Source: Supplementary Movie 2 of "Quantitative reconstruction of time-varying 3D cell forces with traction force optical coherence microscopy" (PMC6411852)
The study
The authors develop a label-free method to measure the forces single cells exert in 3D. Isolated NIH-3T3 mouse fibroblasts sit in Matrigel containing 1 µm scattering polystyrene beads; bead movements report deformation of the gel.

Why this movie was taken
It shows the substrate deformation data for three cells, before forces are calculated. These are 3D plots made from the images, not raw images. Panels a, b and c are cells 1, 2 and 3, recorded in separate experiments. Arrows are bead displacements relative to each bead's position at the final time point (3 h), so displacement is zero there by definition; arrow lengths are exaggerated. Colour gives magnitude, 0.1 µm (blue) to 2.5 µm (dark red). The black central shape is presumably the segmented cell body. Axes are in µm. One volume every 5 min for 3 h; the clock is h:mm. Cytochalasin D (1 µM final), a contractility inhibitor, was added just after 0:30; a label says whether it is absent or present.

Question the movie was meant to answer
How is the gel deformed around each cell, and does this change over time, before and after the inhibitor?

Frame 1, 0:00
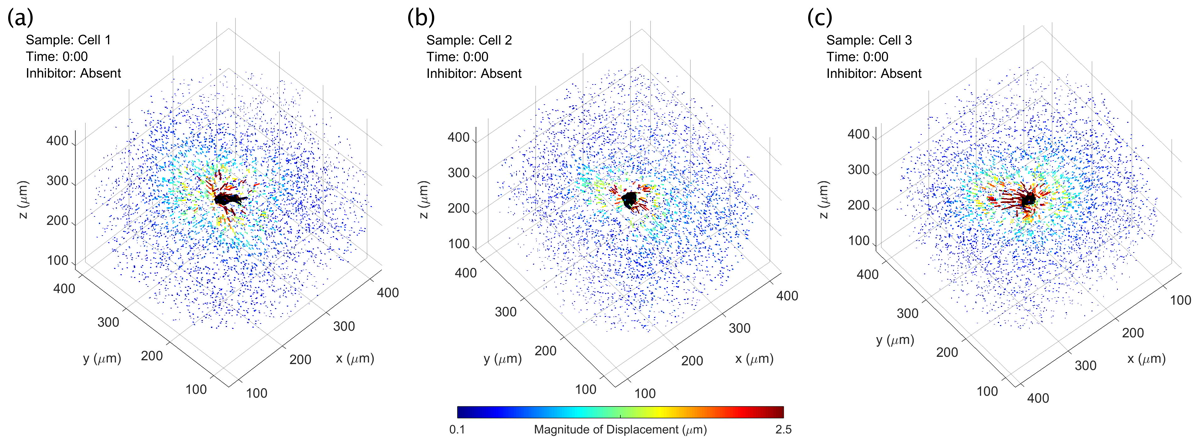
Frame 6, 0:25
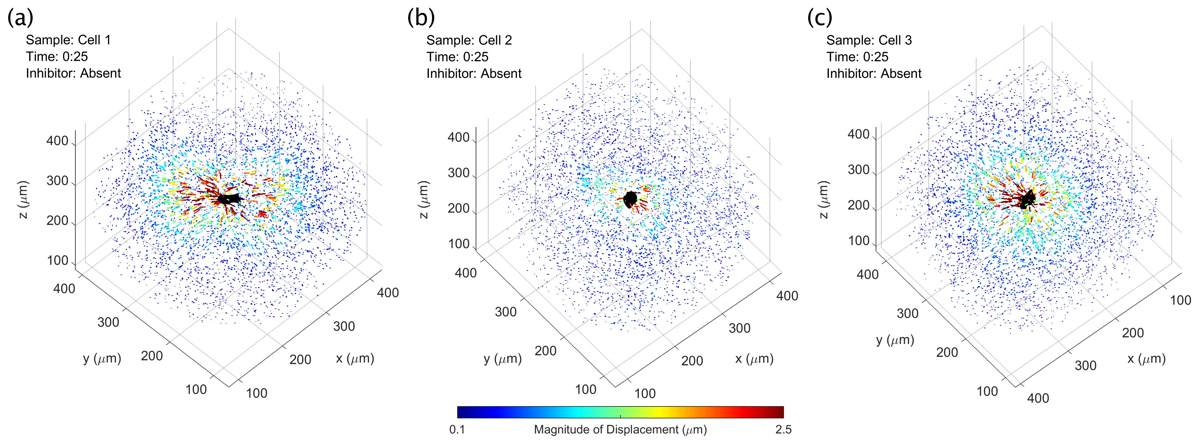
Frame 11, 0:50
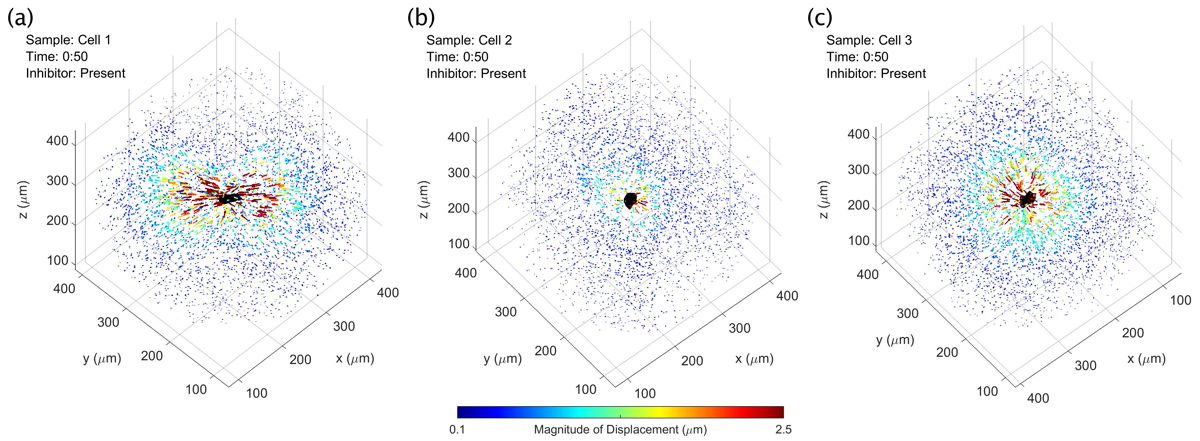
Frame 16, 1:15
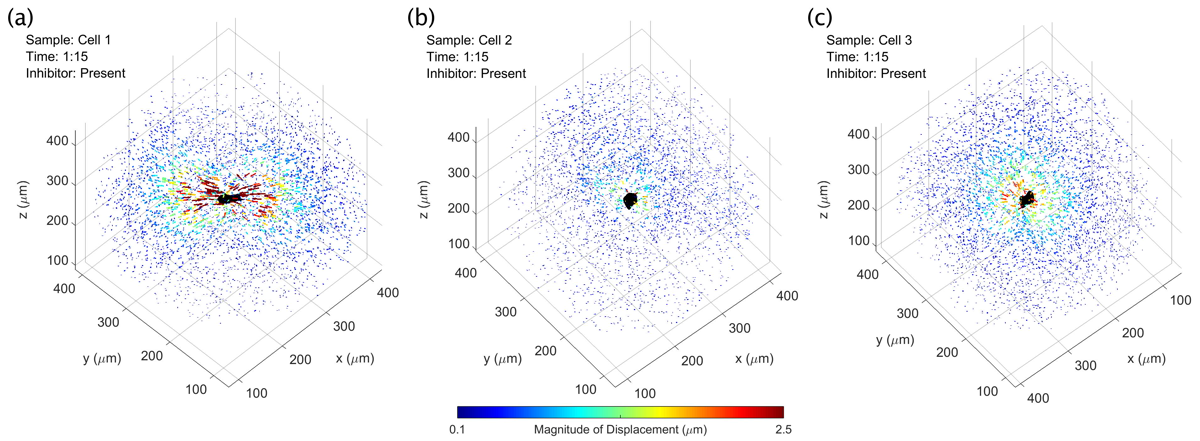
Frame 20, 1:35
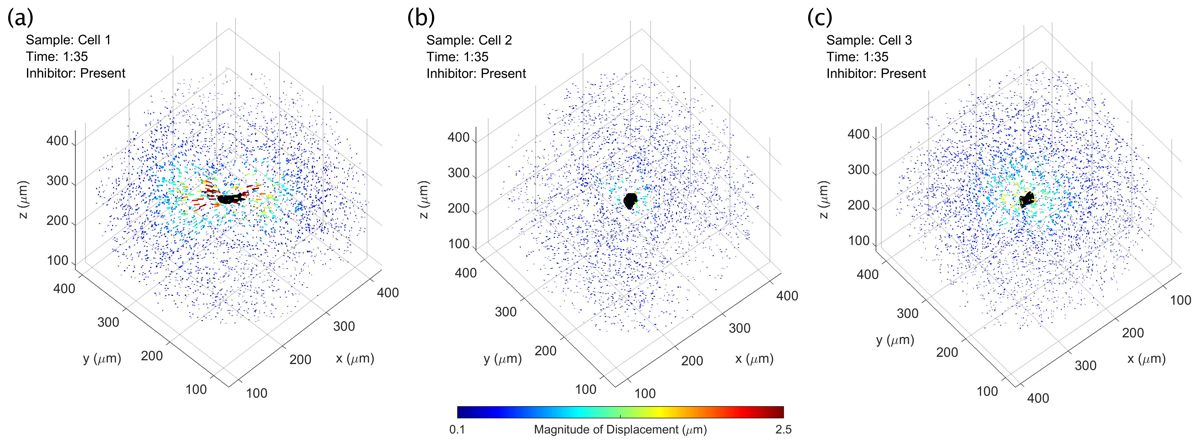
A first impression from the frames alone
Cell 1's length runs opposite to the gel strain: it shortens as strain builds and lengthens as strain drains under cytochalasin D. Seen: the outline shortens as the two-ended field grows, stays short near peak strain, then becomes slim and long again from about 1:35 as the field fades. Established: cytochalasin often makes fibroblasts retract or arborize, so smooth re-lengthening to about the original length is not the simplest expectation. Inference: elastic recoil may pull the ends out, but the length change looks larger than bead displacements of a few micrometres would supply. If so, something else contributes, such as microtubule-supported extension or thin processes that were always there and were only missed by segmentation at peak strain.

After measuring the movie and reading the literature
Relaxing gel largely explains a drugged cell's lengthening
In one fibroblast, the computed outline lengthens by about 10 µm as a force-blocking drug takes hold, and most of this (about 8 µm) is matched by the neighbouring gel springing back, while the earlier shortening is probably mostly thin arms that the outlining software stopped including.

The limits come first. This is 1 of 3 cells, and the length change is confirmed only in the computed mesh. In the raw images, which show one plane of the same cell, thresholded length does not increase after the drug at any of four thresholds, though that measure is unstable. Cell length in 3D, attachment to the gel and microtubules could not be tested.

What is seen: in Movie 3, where no arrows cover the mesh, cell 1 falls from 53.5 to about 38 µm within 20 minutes, before the drug, stays near 39 µm at peak strain, and returns to about 49 µm. Beads at its two ends, tracked in raw Movie 1b, approach and then separate again. The supplement confirms that this is cell 1. Many end beads move 3-6 µm, above the 2.5 µm top of the colour scale, so the reader's impression that bead motion was too small probably came from a saturated scale.

From peak to end the mesh gains 10.1 µm. Across all 42 pairs of end beads, the gel opens by a median 7.8 µm, range 5.1-10.0. Gel recoil thus matches most of the lengthening, and all or half of it depending on the pair. The slope of mesh on gap is 0.98 for the bead set first chosen, and a median 1.11 over all pairs, or 1.29 without two frames sharing one reused-looking outline. Raw texture right of centre moves out 2.4-4.7 µm in step with the gel, but texture left of centre does not move. I therefore hold passive recoil as the main cause at 0.72, with segmentation change as the chief rival and a small active contribution not excluded.

The early shortening differs. Frames 1-2 lie 9-11 µm above the later relation. The mesh then loses its thin forks, while raw images still show fine processes and keep their right-hand reach. The authors state that their method can suppress static fine processes. Segmentation loss is likely (0.7); retraction out of plane is possible.

Cells 2 and 3 do not repeat it, but are nearly round. Figures 6, 8 and 9 and S.5 show strain, force or error, with no cell length. The nearest paper opened, PMC3316584, already shows gel recovery after cytochalasin D. What remains new is one length-against-recoil course in one cell. The useful lesson is caution: mesh shape changes here should be checked against raw volumes.

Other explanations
Microtubule-supported extension: for, about 2 µm unmatched by the median bead pair, microtubule bundles and processes remain in cytochalasin B-treated fibroblasts (PMC4847871), and the raw right fringe moves out a few µm at 35-85 min. Against, most of the length is matched by gel; no microtubule test exists. About 0.08 as main cause, more as a minor contributor.
Segmentation change throughout: for, raw thresholded length does not lengthen, missing processes, duplicate outlines. Against, gel recoil of similar size and outward raw texture on the right. About 0.18 as main cause of the late phase, 0.7 for the early phase.
Real retraction of right-hand processes before the drug: for, progressive loss in the mesh; against, raw reach maintained. About 0.25 for the early phase.
Occlusion by arrows: for, visible in Movie 2; against, same course in uncovered Movie 3. Exaggerates only.
Drift: against, at most 1.2 px (0.75 µm) and subtracted.

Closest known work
Nearest: PMC3316584 (opened by keyword): cytochalasin D (4 µM) relaxes single carcinoma cells in collagen and bead positions recover the undeformed gel (its Movie S2, described, not watched). Same principle; differs in cell, gel, and no length course found. Left as new: only the time course of mesh length against bead gap, in 1 cell.
PMC6411852 (source, opened): same cell; contraction, relaxation and lost processes reported; length not plotted.
PMC6414652 (opened by keyword): NIH3T3 cells in deformable fibres; matrix recoil displaces the cell; trigger is adhesion failure.
PMC4847871 (opened by keyword): cytochalasin B leaves microtubules and long processes in chick fibroblasts, mostly over 72 h.
PMC2764386 (opened by keyword): protrusion and retraction pull on collagen; no cytochalasin re-lengthening in passages returned.
PMC3066163 (opened by keyword): nothing relevant returned.
From memory, unverified: corneal fibroblasts elongating in collagen after contractility inhibitors; not found.

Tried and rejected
Black shape in Movie 2 as a ruler: arrows cover it. Raw cell length by threshold: tried twice; it does not lengthen after the drug, which counts against the reading, but it is unstable, with results from 10.8 to 43.7 µm depending on threshold. Outermost crossing in a narrow strip: several values sit at the window limits (25.9 and -15.8 µm), so only the threshold of 90 on the right is usable (3-px and 4-px half-width: 16.5, 17.1, 19.0, 22.2, then 22.2 or 21.5 µm). That right edge moves out already before peak strain, so it does not show shortening. Full-length correlation 0-180 min (r 0.73): rejected as proof, because frames 1-2 depart by 9-11 µm. My earlier statement that no length is left over: withdrawn, since it depended on the chosen beads. My earlier statement that raw cell edge and beads move together at both ends: narrowed to the right side.

